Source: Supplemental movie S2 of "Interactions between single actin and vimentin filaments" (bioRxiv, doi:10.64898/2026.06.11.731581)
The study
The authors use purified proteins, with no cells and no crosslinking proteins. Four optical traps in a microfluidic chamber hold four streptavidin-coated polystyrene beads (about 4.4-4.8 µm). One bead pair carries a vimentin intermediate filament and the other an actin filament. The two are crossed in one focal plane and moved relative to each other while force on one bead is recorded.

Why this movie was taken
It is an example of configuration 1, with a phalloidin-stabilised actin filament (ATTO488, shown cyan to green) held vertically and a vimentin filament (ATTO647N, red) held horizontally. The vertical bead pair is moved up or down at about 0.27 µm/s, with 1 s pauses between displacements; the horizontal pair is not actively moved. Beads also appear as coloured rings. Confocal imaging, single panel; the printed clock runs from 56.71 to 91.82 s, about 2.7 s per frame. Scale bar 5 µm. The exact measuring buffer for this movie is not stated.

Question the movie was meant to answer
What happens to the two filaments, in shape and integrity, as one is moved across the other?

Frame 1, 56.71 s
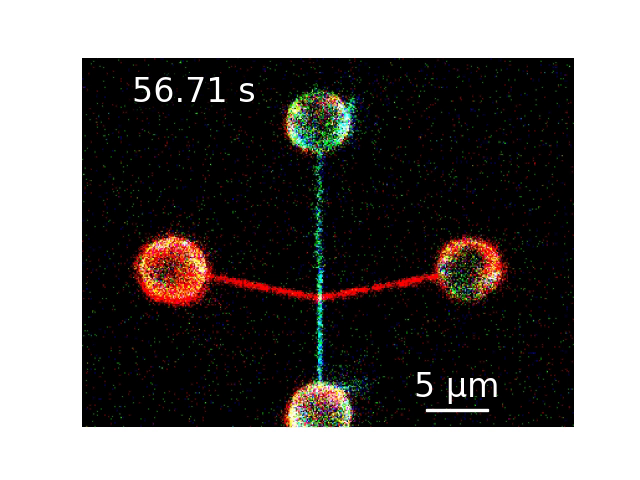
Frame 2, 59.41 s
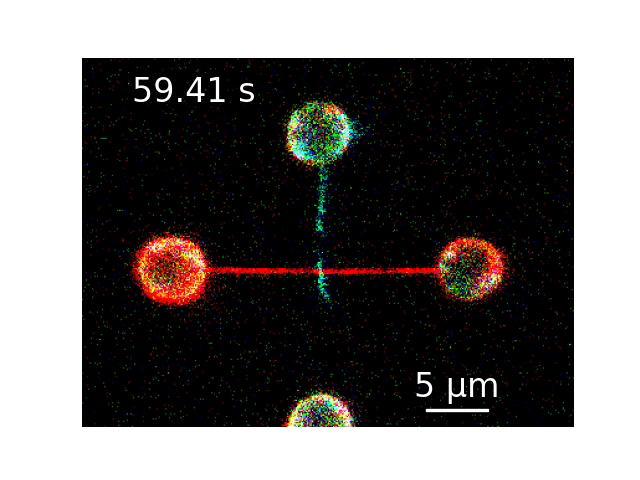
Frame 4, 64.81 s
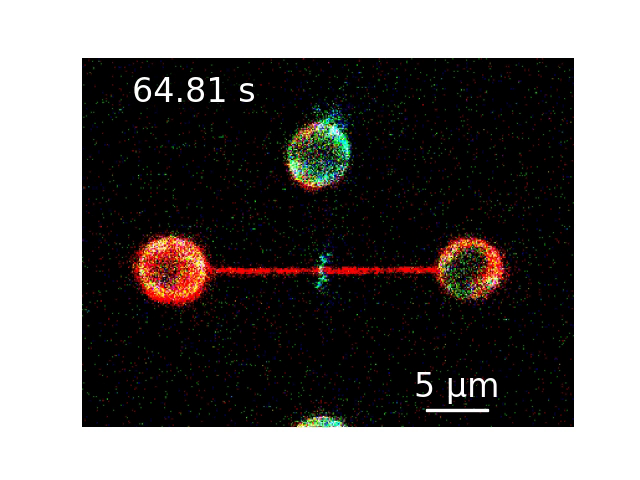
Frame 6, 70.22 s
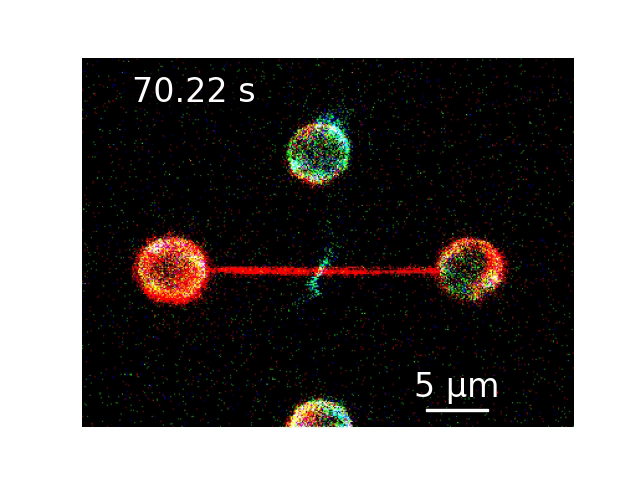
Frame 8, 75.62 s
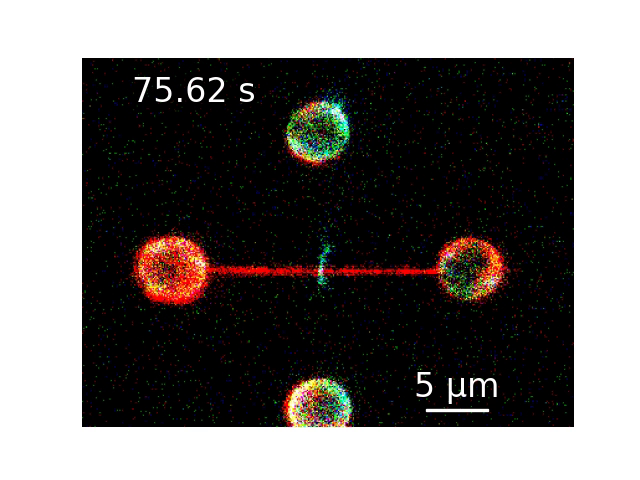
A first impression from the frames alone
A bare contact with no crosslinker keeps its place on both filaments through loading, slack, reversed loading and a second failure. Frames: vimentin is bent at the crossing in frame 1, straight in frames 2-10, bent the other way in frames 11-13 and straight in 14. Actin stays on the same vimentin site throughout, within about 0.2 µm. The taut length from contact to upper bead is about the same in frames 1, 12 and 13. Inference: sliding friction should let actin slip, or drift once it is slack, so a localised adhesion that outlasts actin under load in either direction fits better. A wrap or a chance defect on one filament is still possible.

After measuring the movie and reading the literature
Actin–vimentin contact stays put while actin breaks
In one filament pair, the point where actin crosses vimentin stayed within about 0.2 µm along vimentin for 35 s, through a downward pull, an actin break, about 20 s of slack, an upward pull and a second break, which fits two filaments stuck together better than two sliding past each other.

What cannot be tested comes first: there is no force trace, no z-stack, and 2.7 s passes between frames. What follows is one filament pair.

When actin is drawn lengthwise across vimentin it can slide, or it can stick and pull. Here it sticks. Vimentin is bent down in the first frame, springs straight when the lower actin arm fails, lies straight for about 20 s, bends up as the surviving arm is pulled, and springs straight when that arm fails too. Actin remains on vimentin after both breaks.

Along vimentin the contact stays within 0.18 µm for 35 s. In the slack frames, where this matters, drift is -0.013 ± 0.067 µm, and an artificial drift of 0.2 µm added to the same frames is recovered, so larger movement would have been seen. Along actin, the one clean loading step changed the distance to the upper bead by 0.02-0.11 µm; free sliding predicts about 0.85 µm.

Several measurements weaken the first reader's wording. The actin site matches between the two loadings only to 0.3-0.4 µm, because scanning stretches images moving down and compresses those moving up. The visible tail is shorter later, through focus or slip. In S1 a loaded contact moves 0.2-0.3 µm. And under load the pull is at the vimentin mid-point, where a frictionless ring would rest too.

The other movies support sticking but not the whole sequence. In S3 the crossing slides when unbound, then locks at 8.59-8.63 µm while the bead moves 2.2 µm, and is still locked in the single frame after actin breaks. S1 holds, then lets go. Reversed loading of a surviving contact appears in neither. S1 and S2 share beads, so the three movies are two independent sets.

A localised adhesion stronger than the weakest point in actin is the best explanation. Slow slip, a wrap, or brief unbinding in slack remain possible; the chemistry is untested. By the authors' rate, about 0.025 per second without load, lasting 35 s is unremarkable.

The paper already says actin breaks while the bond remains intact, and Figure 2a(ii) prints this movie's two pulls and two breaks. Figure S6 shows broken actin held and loaded again. Vimentin and microtubules hold similarly (PMC8213705), whereas ezrin slides along actin (PMC9355349). What is left is a position measurement in one pair, of low interest.

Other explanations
1. Free or low-friction sliding (about 2%). Against: about 0.85 µm expected in step 12-13, 0.02-0.11 µm seen; no drift in slack.

2. Adhesion with slow slip (about 5-10%). For: 0.3-0.4 µm mismatch between loadings, shorter visible tail, S1 movement. Against: scan skew and focus loss predict the same.

3. Wrap or entanglement (about 7%). For: no z-stack; slack arms leave focus. Against: frame 1 is already loaded while both actin ends are on beads, and a simple crossing cannot block actin moving along its own axis (inference); the tail swings to both sides with no visible loop.

4. Unbinding and rebinding at the same place in slack (about 5%). For: 2.7 s sampling. Against: paper binding rate about 0.02 /s.

5. Sticky defect: a form of adhesion, not its opposite. S1 and S2 actin sites differ by about 1.8 µm; vimentin sites by about 0.35 µm, where geometry forces nearly the same spot. One special actin site disfavoured; a vimentin site untestable.

6. Display, splice or drift artefact (<1%).

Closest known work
Nearest: the source preprint (opened). Same movie and same conclusion that the bond survives actin breaking. Left as new: only the position measurement on one pair.

PMC8213705, Schaedel 2021 (passages opened): same four-bead assay, microtubule and vimentin, no crosslinker; contacts break at 1-65 pN or hold until the microtubule comes off its bead. Different partner; the passages read do not follow one contact through reversal.

PMC9355349, ezrin sliding anchor (passages opened): contrast case; complexes slide along F-actin over micrometres while resisting perpendicular detachment.

PMC11763517, nestin tail (passages opened): cites vimentin binding actin through its tail; measures nestin tail on actin by AFM.

PMC6744490 and PMC3972185 (abstracts only): vimentin tail at the mitotic actin cortex; attraction between intermediate filaments in bulk networks.

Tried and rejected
Frame 1 against frames 12-13 as proof of 0.4 µm slip: not accepted, since bead-pair separation shifts 1.1 µm at the reversal, as scan timing would produce; not excluded either.
"Actin always breaks 1-2 µm from the contact" and "the tail shortens": rejected as findings, because slack actin leaves focus and shows the same visible length.
S3 rebinding near the same vimentin site (9.05, then 8.6 µm) as a sticky spot: two events, within scan skew; not claimed.
My first figure of 0.01 µm for frame 12-13 used whole-pixel contact positions; replaced by 0.02-0.11 µm from the sub-pixel fit.
Contact x in a check used a wrong column; discarded, redone in a check.
Force alignment asked for by the first reader: not possible, no trace supplied.

